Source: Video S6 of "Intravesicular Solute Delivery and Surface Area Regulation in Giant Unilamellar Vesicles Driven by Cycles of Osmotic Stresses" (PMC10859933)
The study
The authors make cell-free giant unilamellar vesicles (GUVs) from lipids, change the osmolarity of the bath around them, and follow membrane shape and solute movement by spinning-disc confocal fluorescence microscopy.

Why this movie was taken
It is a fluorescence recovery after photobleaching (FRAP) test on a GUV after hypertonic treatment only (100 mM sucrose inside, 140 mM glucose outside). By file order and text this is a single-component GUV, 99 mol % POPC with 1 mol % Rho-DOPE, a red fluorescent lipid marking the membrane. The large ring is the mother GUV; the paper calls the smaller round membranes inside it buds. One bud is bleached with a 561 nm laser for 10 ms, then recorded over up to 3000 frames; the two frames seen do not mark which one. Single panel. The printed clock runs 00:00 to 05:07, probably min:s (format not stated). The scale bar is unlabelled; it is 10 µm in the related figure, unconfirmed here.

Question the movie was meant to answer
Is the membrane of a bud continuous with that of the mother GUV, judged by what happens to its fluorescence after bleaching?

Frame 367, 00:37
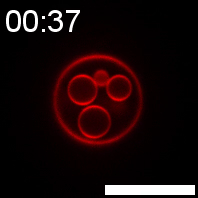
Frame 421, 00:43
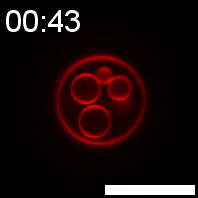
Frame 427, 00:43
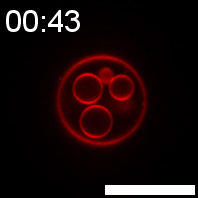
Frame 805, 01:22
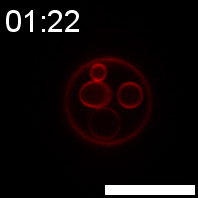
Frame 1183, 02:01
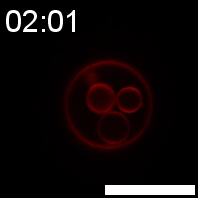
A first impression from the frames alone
The bleach appears to release membrane slack at once: a long tubule appears and the left bud turns oval, while the mother's size holds. Seen in frames: at 00:43 the left and right buds are taut circles with no long tubule. After the pulse a curved tubule arises from the right bud (clear at 00:52) and the left bud becomes oval and stays so past 01:36. The right bud keeps nearly the same diameter, and the mother's widest section is almost equal at 00:10, 01:01 and 03:18, so neither obviously paid for the extra membrane. Established knowledge: light-driven lipid oxidation can enlarge bilayer area, shown with photosensitisers. Inference: a 561 nm FRAP pulse on ordinary Rho-DOPE may itself remodel the membrane, and could even create or open the tubular links whose existence FRAP is meant to test. Local heating or a pulse-driven tilt that brings a hidden tubule into view remain alternatives.

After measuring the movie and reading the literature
Vesicle tubule appears at the bleach pulse
In one artificial lipid vesicle (1 of 3 bleaching movies), a long thin membrane tube appeared on a neighbouring bud within a few frames of a bleaching pulse and another bud lost its roundness for over a minute, but whether the light itself or a jolt at the same moment did this is untested.

The observation holds in one vesicle; its cause is untested. No dose series, other wavelength, scavenger or full z-stack exists, and no tube appears in the two other FRAP movies (1 of 3 in all).

The vesicle carries four inward buds. For 43 s they stay taut spheres; then the bottom bud is bleached. In the next stored frame a bright curved tube rises from the right-hand, non-target bud, and the paper's own bleach panel, stamped 00:43, already shows it. The left bud leaves circularity more slowly: its median ellipticity goes from under 0.01 to 0.03, 0.09 and 0.13, then back to 0.007 with its radius unchanged. "Turns oval at once and stays" is nearer to "starts at the pulse, grows for a minute, reverses". Contact with the small top bud may contribute.

Was the tube merely hidden? The plane does shift at the pulse (mother ring 43 to 39 px). But frames from the same depth before the pulse, and a focus sweep at 6-11 s, show no long tube. Only every fifth frame is stored, and short rods existed beforehand, so a small connector may have lengthened.

The claim that nobody paid for the membrane is weak. The right bud kept its radius and is excluded. The mother kept hers too (48.37, 48.30, 48.49 px), but the tube, judged by brightness, needs only about half a percent of her area, which is within error. New area, tiny volume loss and redistribution cannot be told apart.

The pulse reached far beyond its target: the mother's rim lost about 60% of its signal and both neighbouring buds a third or more. In a deflated, unsaturated membrane that makes photo-oxidation credible, and published work shows light producing slack and tubules within seconds when a sensitizer is present. In the ternary FRAP movie red puncta appear at the pulse, out of focus; in the POPC vesicle re-inflated before FRAP nothing changes. This fits a tension-dependent light effect, but equally a jolt, because an axial shift accompanies the pulse in just the two movies that react.

The strongest inference, that the pulse could create the links FRAP tests, has no support: the tube sits on a bud that was not the target, and the target recovers without a visible tube. The paper pictures the tube in Fig. 1h but does not discuss it.

Verdict: a real, pulse-timed event in a single vesicle; light and jolt nearly equal; a caution for FRAP on floppy vesicles and, if light did it, a new instance of known light-driven remodelling.

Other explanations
1. Mechanical jolt, flow, refocus or optical force pulled a tether between bodies already linked (about 38%, nearly equal to light). For: axial shift here and in S7, none in S8; tube appears as the small top bud moves away from the right bud. Against: ovalness keeps growing after the shift relaxes; the large focus sweep (61-106) drew no long tube in sampled frames. Needed test: a jolt or non-absorbed pulse; not available.
2. Hidden tubule brought into view by tilt or focus (about 12%). For: plane did shift; short rods pre-exist. Against: matching-depth frames and the sweep lack it; does not explain ovalness. Only every 5th frame is stored, so the sweep is incomplete.
3. Spontaneous osmotic tubulation by chance (about 5%). For: S2 shows such shapes without a pulse. Against: timing.
4. Left bud's ovalness from contact with, or pull by, the small top bud (plausible contributor, would unlink it from the tube). For: they touch during 511-1113 and the bud rounds as the small one leaves the plane, about 1183-1284. Against: onset follows the pulse.
5. Heating or unequal leaflet bleaching: not testable (about 3% together with other causes).
6. Display or splice artefact: unlikely; Fig. 1h shows the same shapes.

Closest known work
Nearest opened: PMC11481189: light on a sensitizer-loaded GUV forms lipid hydroperoxides; area rises with high-amplitude fluctuations for about a second, then tubule-like structures bud off. Same: light, sudden slack, tubules, rhodamine-lipid label. Differs: HPTS sensitizer at 405 nm, DOPC; 561 nm only imaged.
PMC8323123 (opened): osmotically deflated Rhodamine-PE GUVs remodel within seconds of 405 nm light with Ce6; volume constant without Ce6. Same: deflated vesicle plus light. Differs: sensitizer, division not tubule; its control is at 405 nm, so it says little about 561 nm.
PMC6096984 (abstract only): azobenzene photoswitch raises area over 5% and drives budding.
PMC6081385 (abstract only): deflated charged GUVs form inward nanotubes without light; favours the no-oxidation rivals.
Left as new: a tubule at a FRAP pulse with no added sensitizer, in one vesicle. No retrieved paper reported that; the search covered titles and abstracts only.

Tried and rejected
Mother size as a test of who paid: rejected as uninformative. Radius spread is about 0.2 px (0.4%, or 0.8% of area), while the tube needs about 0.5% of area if the optical section is 1 um. The right bud is ruled out as sole payer: it would have had to shrink about 0.5 px. Ovalness at aspect 1.2 needs only about 0.6% of the left bud's area. First circle tracking lost targets over longer spans and was replaced by ring detection. Automatic tube detection failed its positive control. Mother angularity failed as proof, since an oblique pre-pulse plane scores as high. S7 puncta counts did not discriminate before from after (22-31 before, 9-32 after; rim peaks counted), so only the pictures and the lack of blue contrast at 79-85 are used.

